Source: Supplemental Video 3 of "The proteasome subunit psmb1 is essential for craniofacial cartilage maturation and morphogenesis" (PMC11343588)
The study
The authors use zebrafish carrying psmb1 hi2939, a retroviral insertion in the first intron of psmb1, which encodes the proteasome subunit beta 1. They compare wild-type, heterozygous and homozygous mutant siblings to ask what the proteasome does in the cartilages, muscles and tendons of the face.

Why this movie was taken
It is part of the examination of tendon development, alongside staining of fixed larvae for tendon markers. Live embryos carry two reporters: scxa:mCherry (orange, tendon cells) and col2a1a:EGFP (green, chondrocytes). Three panels, labelled in the frames, show psmb1+/+ (left), psmb1+/- (middle) and psmb1-/- (right). The craniofacial region was imaged in agarose on a spinning disk confocal from 55 to 70 hours postfertilization, one image every hour. Each panel has a scale bar at bottom left and a small printed clock at bottom right; neither value is legible at this size. The orientation of the head is not stated.

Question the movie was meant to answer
How do scxa-positive tendon cells and col2a1a-positive chondrocytes behave and arrange themselves over this period, and does this depend on psmb1 genotype?

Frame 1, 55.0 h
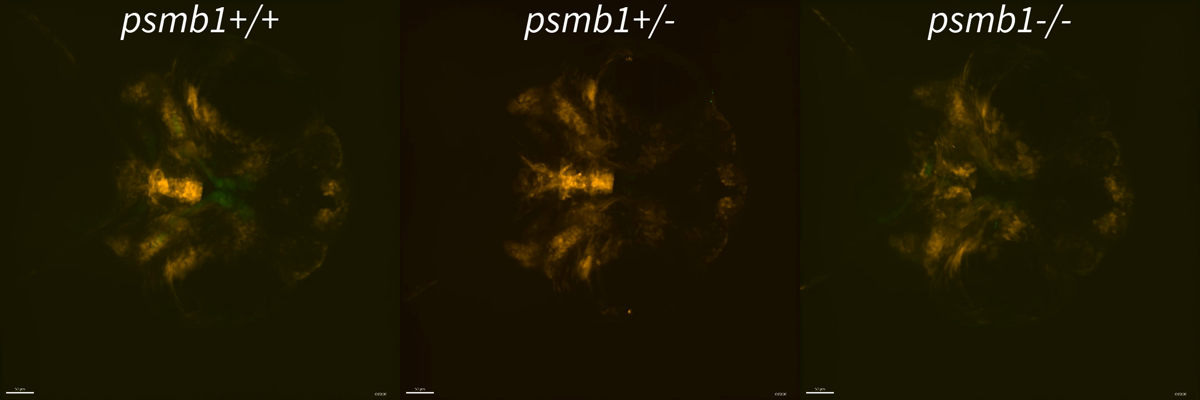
Cranial tendons in zebrafish come largely from neural crest cells that switch on scxa, gather where muscle will meet cartilage, and then compact and align into attachments that carry the pull of the jaw muscles. Chondrocytes, marked here by col2a1a:EGFP, build the skeleton they anchor to. Psmb1 is a subunit of the proteasome's catalytic core, which clears damaged and regulatory proteins, so the experiment asks whether limiting this turnover disturbs how the two cell types arrange themselves.

At 55 h, scxa-positive cells are already sorted into groups in the wild type and heterozygote: a compact midline block, made of a front and a rear part and probably a ventral midline tendon territory, flanked by nearly mirror-image oblique bands. Behind the heterozygote's block, strands already diverge, so some cells are elongating. In the homozygous mutant, scxa is still expressed, so tendon fate is not lost, but the midline population is split into a left and a right patch about 34 µm apart, and the lateral groups are less separated. The two halves may have failed to converge, or may simply lag; with one fish per genotype, individual variation is possible too.

Chondrocyte signal is weak. It is clearest just ahead of the wild-type block, where two strips converge on the midline, probably the trabeculae of the skull base; the mutant shows a much fainter pair and the heterozygote barely any. The heterozygote is displayed with a different background level, so its EGFP brightness cannot be compared directly.

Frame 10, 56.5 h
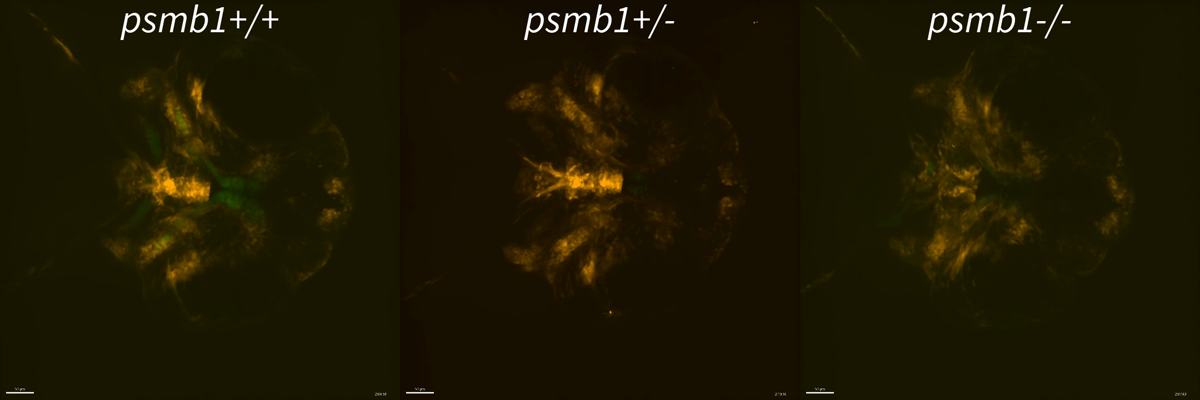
In the wild type and heterozygote, the midline scxa-positive population is moving toward the front of the face as a cohesive unit. Its leading end advances about 15 µm in two hours and its rear part 11–12 µm, while the flanking bands hardly shift forward. Because both parts move, new scxa expression at the leading edge can explain little of it; growth of the floor of the face may be carrying the cells, or they may be rearranging along the midline. In the heterozygote, strands diverging from the rear end sharpen into a fork, consistent with tendon cells elongating and aligning.

Chondrocytes raise col2a1a reporter output at the same time. The wild-type group ahead of the block brightens and the faint rods beside it become clearer, while the heterozygote now shows a weak pair of patches, so its cartilage programme is present but dim.

The mutant's two midline patches remain separate, but they have begun to draw together, from about 34 to 30 µm apart, with scxa signal starting to fill the gap. They advance about 7 µm, roughly half as far as in the siblings. Chondrocyte signal rises only slightly, in the faint pair ahead of the midline. A delay therefore remains possible.

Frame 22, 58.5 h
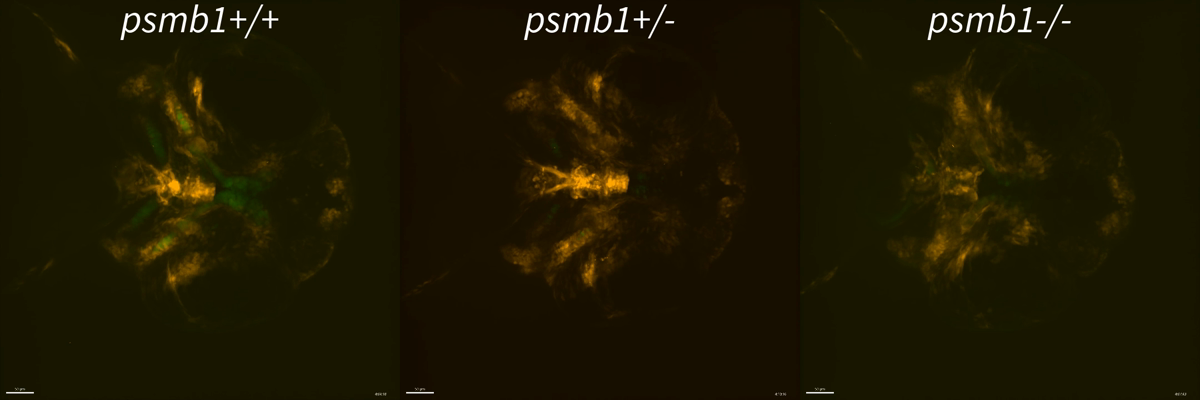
The midline scxa-positive population keeps moving forward slowly in the wild type and heterozygote, about 9–10 µm in two hours. In the heterozygote, the blunt leading segment, the broader rear segment and the narrower waist between them all travel together without changing their spacing, so the block is being displaced rather than stretched. The forked strands behind it become better defined, probably as cells align along future lines of pull.

Chondrocytes now raise col2a1a reporter output at new sites in the heterozygote: paired faint rods flank the midline, and signal appears within an oblique scxa-positive band. The wild type already had these, and its rods brighten further. The heterozygote thus follows the same spatial plan, later or more dimly; reporter dosage or display scaling could explain the difference. Overlap within the band may reflect cartilage beside tendon cells at different depths, or cells expressing both reporters.

The mutant's left and right midline patches keep converging, to about 25 µm apart, while moving forward only about 4 µm. Bringing the two halves together is thus still under way in the mutant, whereas both siblings had a single block at 55 h. Its cartilage signal remains faint.

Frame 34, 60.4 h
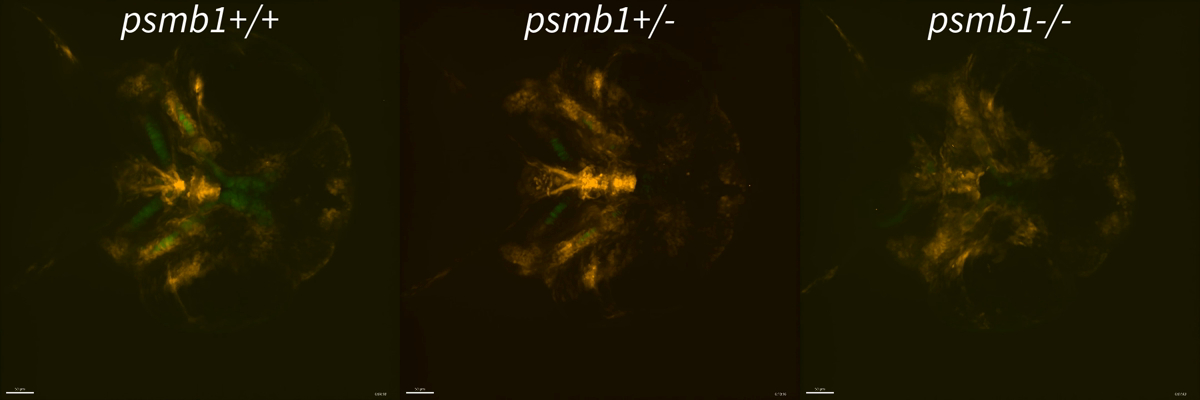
The heterozygote's cartilage programme is catching up in the wild-type pattern. Chondrocytes in the paired rods flanking the midline brighten steadily, and fine cross-striping suggests flattened cells stacking in single file, as zebrafish facial chondrocytes do when they intercalate to lengthen a cartilage. Reporter signal now appears in both oblique scxa-positive bands, so the two sides are differentiating nearly in step. Wild-type rods brighten too.

In the heterozygote, the leading tendon segment, the rear segment and the fork apex all move forward by about 13–16 µm with their spacing unchanged. This favours cells being carried along together over new scxa expression at the tip; growth of the underlying floor of the face could supply the displacement. The wild-type midline advances about 8 µm, and its strands also sharpen into a fork.

The mutant's two midline patches continue to close on each other, now about 23 µm apart with clear scxa signal bridging them, and shift forward about 5 µm. They stay ragged, without segments or a fork. Its chondrocyte signal remains faint and is clearest in the pair of strips ahead of the midline, at the position of the wild-type skull-base cartilage; no flanking rods can be recognised.

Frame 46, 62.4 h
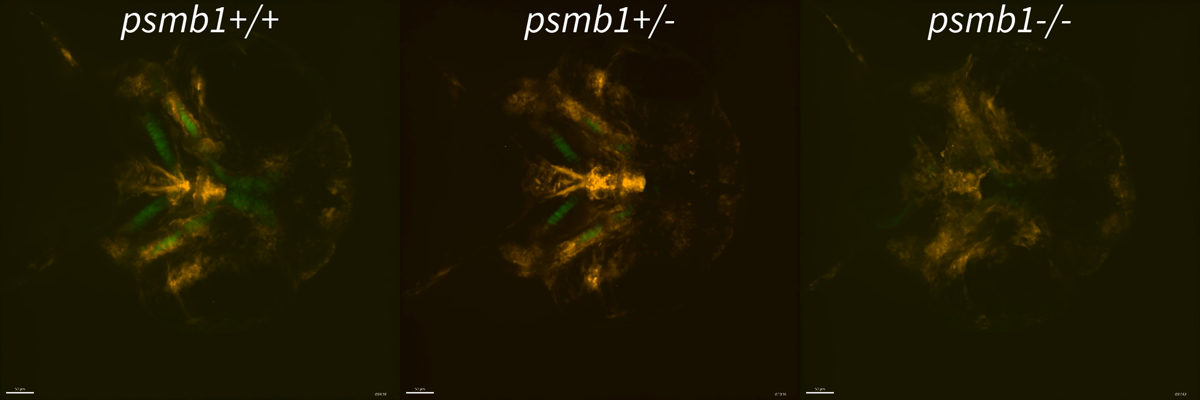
In the heterozygote, cartilage differentiation is spreading along the skeletal elements. Chondrocytes in the flanking rods brighten and reporter-positive stacks become longer, with clearer cross-striping that supports single-file packing. Paired striped patches also strengthen near the front ends of the oblique scxa-positive bands, so more cells there are accumulating detectable EGFP. The group ahead of the midline stays barely visible, however; uniformly lower reporter dosage alone would not explain this uneven catch-up, though greater depth could.

The heterozygote's midline tendon population advances faster than before. Its leading segment moves about 17 µm and its rear segment and fork apex about 15 µm, while outer lateral groups hardly shift, so this is local displacement rather than whole-head drift. The tip gains slightly more ground and the intervening waist clears, probably separating future attachment sites as underlying tissue lengthens. The wild-type tip and fork advance about 9–10 µm together, beside brighter rods.

The mutant's left and right midline patches are now merging, with scxa signal between them nearly as strong as in the patches themselves. They still form no fork or distinct segments and move forward only about 3 µm, and chondrocyte signal barely changes. The mutant thus completes part of the midline gathering late, without the forward extension seen in its siblings.

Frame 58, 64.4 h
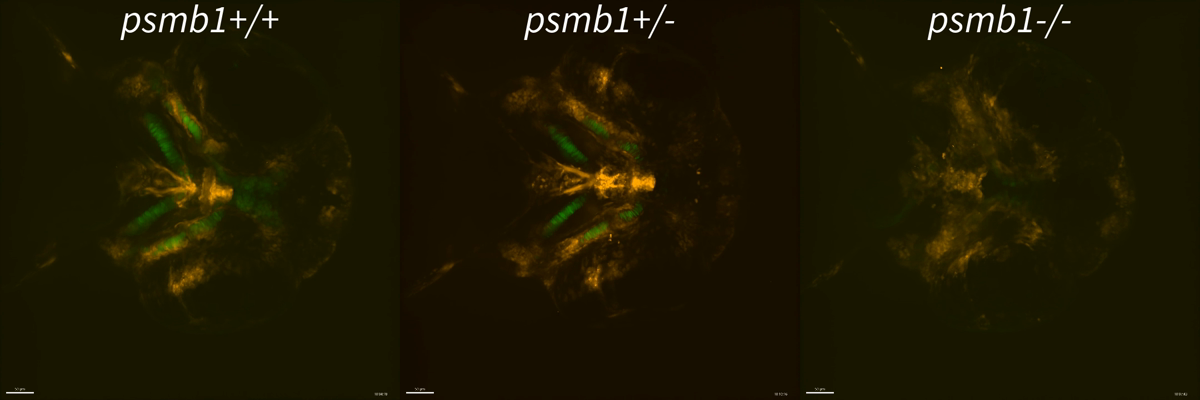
The front of the heterozygote's lower face appears to be extending as a tendon-cartilage unit. The leading scxa-positive segment advances steadily, and the striped chondrocyte patches flanking it shift forward by a similar amount, while the outer lateral tendon groups barely move. This favours growing tissue carrying the tendon cells over migration by those cells alone, though new EGFP in the patches could exaggerate their shift. These patches are probably an early lower-jaw cartilage, with the midline block as its attachment region.

Behind them, chondrocytes in the heterozygote's flanking rods brighten, and the visible stacks lengthen at both ends. Cells at the ends are probably reaching detectable col2a1a output, while stacking and enlargement may add true length. All the pairs stay nearly symmetric.

The wild-type tendon tip also advances, and its rods, already long, change less. In the mutant, the left and right midline patches have joined into one ragged cluster, so its tendon cells can still gather at the midline, at least ten hours later than in the siblings. The cluster's front edge moves only about 2 µm, no fork forms, and chondrocyte signal stays faint. Forward growth and finer tendon patterning thus remain impaired together; which comes first is unresolved.

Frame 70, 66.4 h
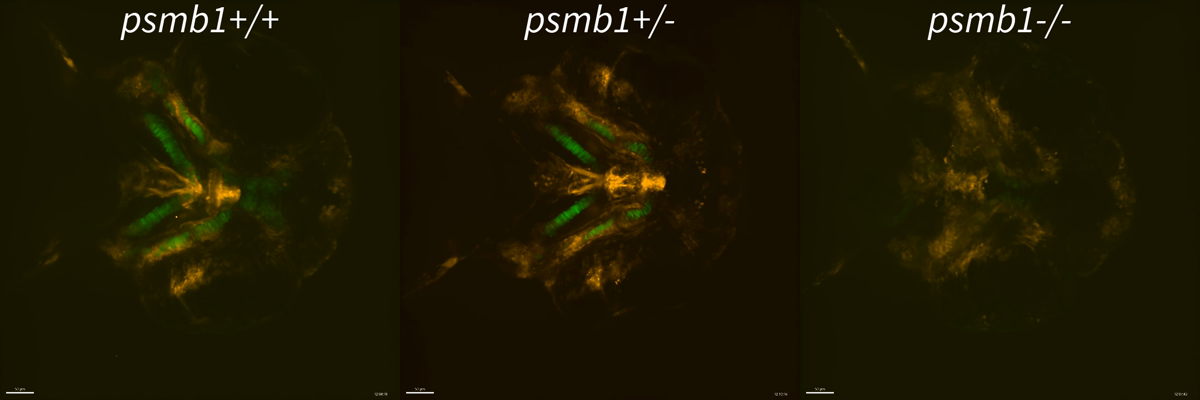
In the heterozygote, the flanking cartilages now lengthen mainly toward the midline and front: the leading ends of their striped chondrocyte stacks advance while the rear ends nearly hold. These rods are probably the ceratohyals. Cell stacking and enlargement could drive this, although brightening EGFP adds some apparent length.

The fork apex, the rear tendon segment and the blunt leading segment all shift forward by almost the same distance, about 17 µm, and the rods' front ends by about 14 µm. The waist therefore hardly lengthens further, whereas the fork's arms appear slightly drawn out because their rear ends lag. This supports tendon cells being carried with growing cartilage or adjoining tissue. The front chondrocyte patches also advance and now curve toward the midline, fitting early Meckel's cartilage. Very faint chondrocyte signal appears on both sides near the rear lateral tendon groups, probably a new site of differentiation.

Wild-type tendons advance slightly less, about 14 µm. The mutant's joined midline cluster narrows and its front edge creeps forward about 5 µm, so compaction continues, but its outline stays ragged and its chondrocyte signal remains a trace, mostly ahead of the midline.

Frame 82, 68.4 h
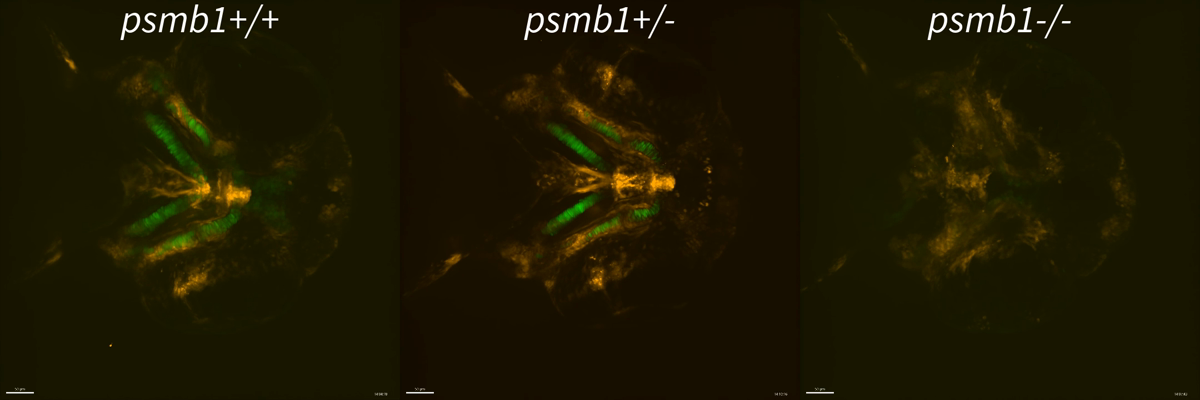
The lower face keeps growing forward in wild type and heterozygote, with cartilage lengthening and midline tendon moving together. In the heterozygote, the front ends of the probable ceratohyals advance while their rear ends hold. The fork apex, rear tendon segment, blunt tip and early Meckel's cartilage all shift by a similar amount, about 14–17 µm in two hours. Such matched movement again fits tendon cells being carried by growing tissue. Stacking and enlarging chondrocytes probably contribute, though brightening EGFP may exaggerate cartilage length. A few cells behind the stack in one oblique band also reach detectable EGFP.

The wild-type tip speeds up and now advances as fast as the heterozygote's, so the two genotypes are growing at matching rates. It closes on the faint chondrocyte group ahead, whose front moves less than half as far. That difference suggests that this group is a separate, deeper cartilage, probably the front of the skull base.

The mutant's midline cluster, now a single mass, narrows further to about 27 µm across but advances only about 2–3 µm and forms no fork. Its chondrocyte signal remains faint, so tendon cells gather at the midline while the siblings' coordinated extension is still missing.

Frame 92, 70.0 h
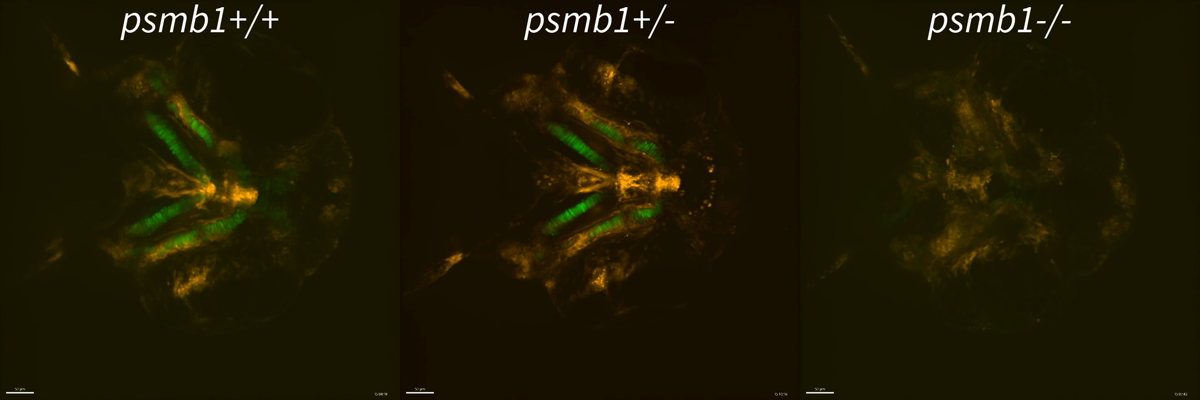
By 70 h, the lower face is still growing forward in both siblings at similar speed: in the last hour the tendon tip advances about 12 µm in the wild type and 10 µm in the heterozygote. In the wild type, the front of early Meckel's cartilage keeps pace with the tip, while the fork apex moves slightly less and the rear ends of the probable ceratohyals hold. The space between tip and fork therefore widens a little. In the heterozygote, Meckel's cartilage shifts about half as far as the tip. Its overall arrangement now closely matches the wild type, so one functional psmb1 copy appears sufficient here, as it is for larval cartilage at 4 days (PMC9746913).

In both, reporter signal dips between Meckel's cartilage and the chondrocyte stack behind it, perhaps at the future jaw joint.

The mutant's scxa-positive cells persist as a single, narrow midline cluster that stays ragged, lacks a fork and advances only slightly. Chondrocyte signal is scant: the strips ahead of the midline, plus a very faint patch within one oblique band where siblings have a stack. Its left and right midline cells have therefore come together, but late and without forward extension, arguing for slow, incomplete organization rather than lost tendon fate. A long general delay or declining health remains possible with one fish, and the movie cannot separate a tendon-cell requirement from effects of poor cartilage growth.

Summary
Facial tendon cells and chondrocytes build the larval jaw together: chondrocytes stack into rods that lengthen, while scxa-positive cells gather into attachment sites that will link muscle to cartilage. At 55 h, siblings carrying at least one functional psmb1 copy already have a single compact midline tendon population with front and rear parts, and paired lateral bands. By the printed clock, from 57 to 63 h this population moves forward with its parts nearly holding their spacing, while a backward-opening fork sharpens; the gap between segments clears mainly later. Chondrocytes meanwhile raise col2a1a reporter output in probable ceratohyals and early Meckel's cartilages, first in the wild type, then in the heterozygote. From 65 to 70 h, the rods' front ends and midline tendons advance together, probably carried by growing tissue, although brightening EGFP may exaggerate cartilage growth. Over 15 h the tendon tip advances about 100 µm in the wild type and 118 µm in the heterozygote. In the homozygous mutant, left and right midline patches about 34 µm apart converge and join at about 63–65 h, but the cluster advances only about 27 µm, stays ragged, and chondrocyte signal stays scant.

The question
The movie answers partly. In wild type and heterozygote, tendon cells form ordered midline and lateral groups alongside lengthening cartilage rods, clearest at 63, 67 and 70 h. The heterozygote's cartilage signal starts weaker, on a differently scaled display, but reaches a similar arrangement. In the mutant, midline tendon cells converge at least eight to ten hours late, and neither a fork, distinct midline segments nor bright rods appear by 70 h. Its faint chondrocyte signal lies mostly ahead of the midline, at the position of the skull-base trabeculae. Organization therefore differs with genotype in these fish, with tendon specification and midline gathering at least partly retained. One fish per genotype, possible tilt, depth or reporter-dosage differences and general delay limit the conclusion. The movie cannot show whether tendon cells need psmb1 themselves or suffer from poor cartilage growth. Missing lower-jaw cartilage in other homozygotes at 4 days, with normal heterozygotes (PMC9746913), argues against a short delay.

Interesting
1. Midline tendon and adjacent cartilage advance together in siblings (65–70 h), suggesting mechanical coupling. Confidence is moderate for matched movement and low for cause. Photoconverting tendon cells, then cutting or ablating neighbouring cartilage, would distinguish carriage from migration.

2. Mutant tendon cells meet at the midline although flanking col2a1a-positive rods are missing, so left-right convergence and forward extension can come apart. In the study's sox10:kaede movie, a different mutant forms mandibular and hyoid arcs over the same hours, so skeletal precursors may be present but slow to activate col2a1a. Confidence is high for the convergence and low for the cause; imaging sox10 and col2a1a reporters in the same mutants, and mosaic psmb1 rescue in neural crest, would test it.

3. Elongated scxa-positive strands behind the face brighten tenfold or more in siblings but only about two- to fivefold in the mutant, so these tendon cells, perhaps trunk or pectoral, do not seem spared. Mutant facial scxa:mCherry dims modestly, but so do wild-type upper lateral groups and the front of the head in all three fish, which points to bleaching or shared decline; bright specks also increase more in the heterozygote. Confidence is moderate. Endogenous scxa and tnmd staining, cell-death labelling and minimally illuminated controls would help.

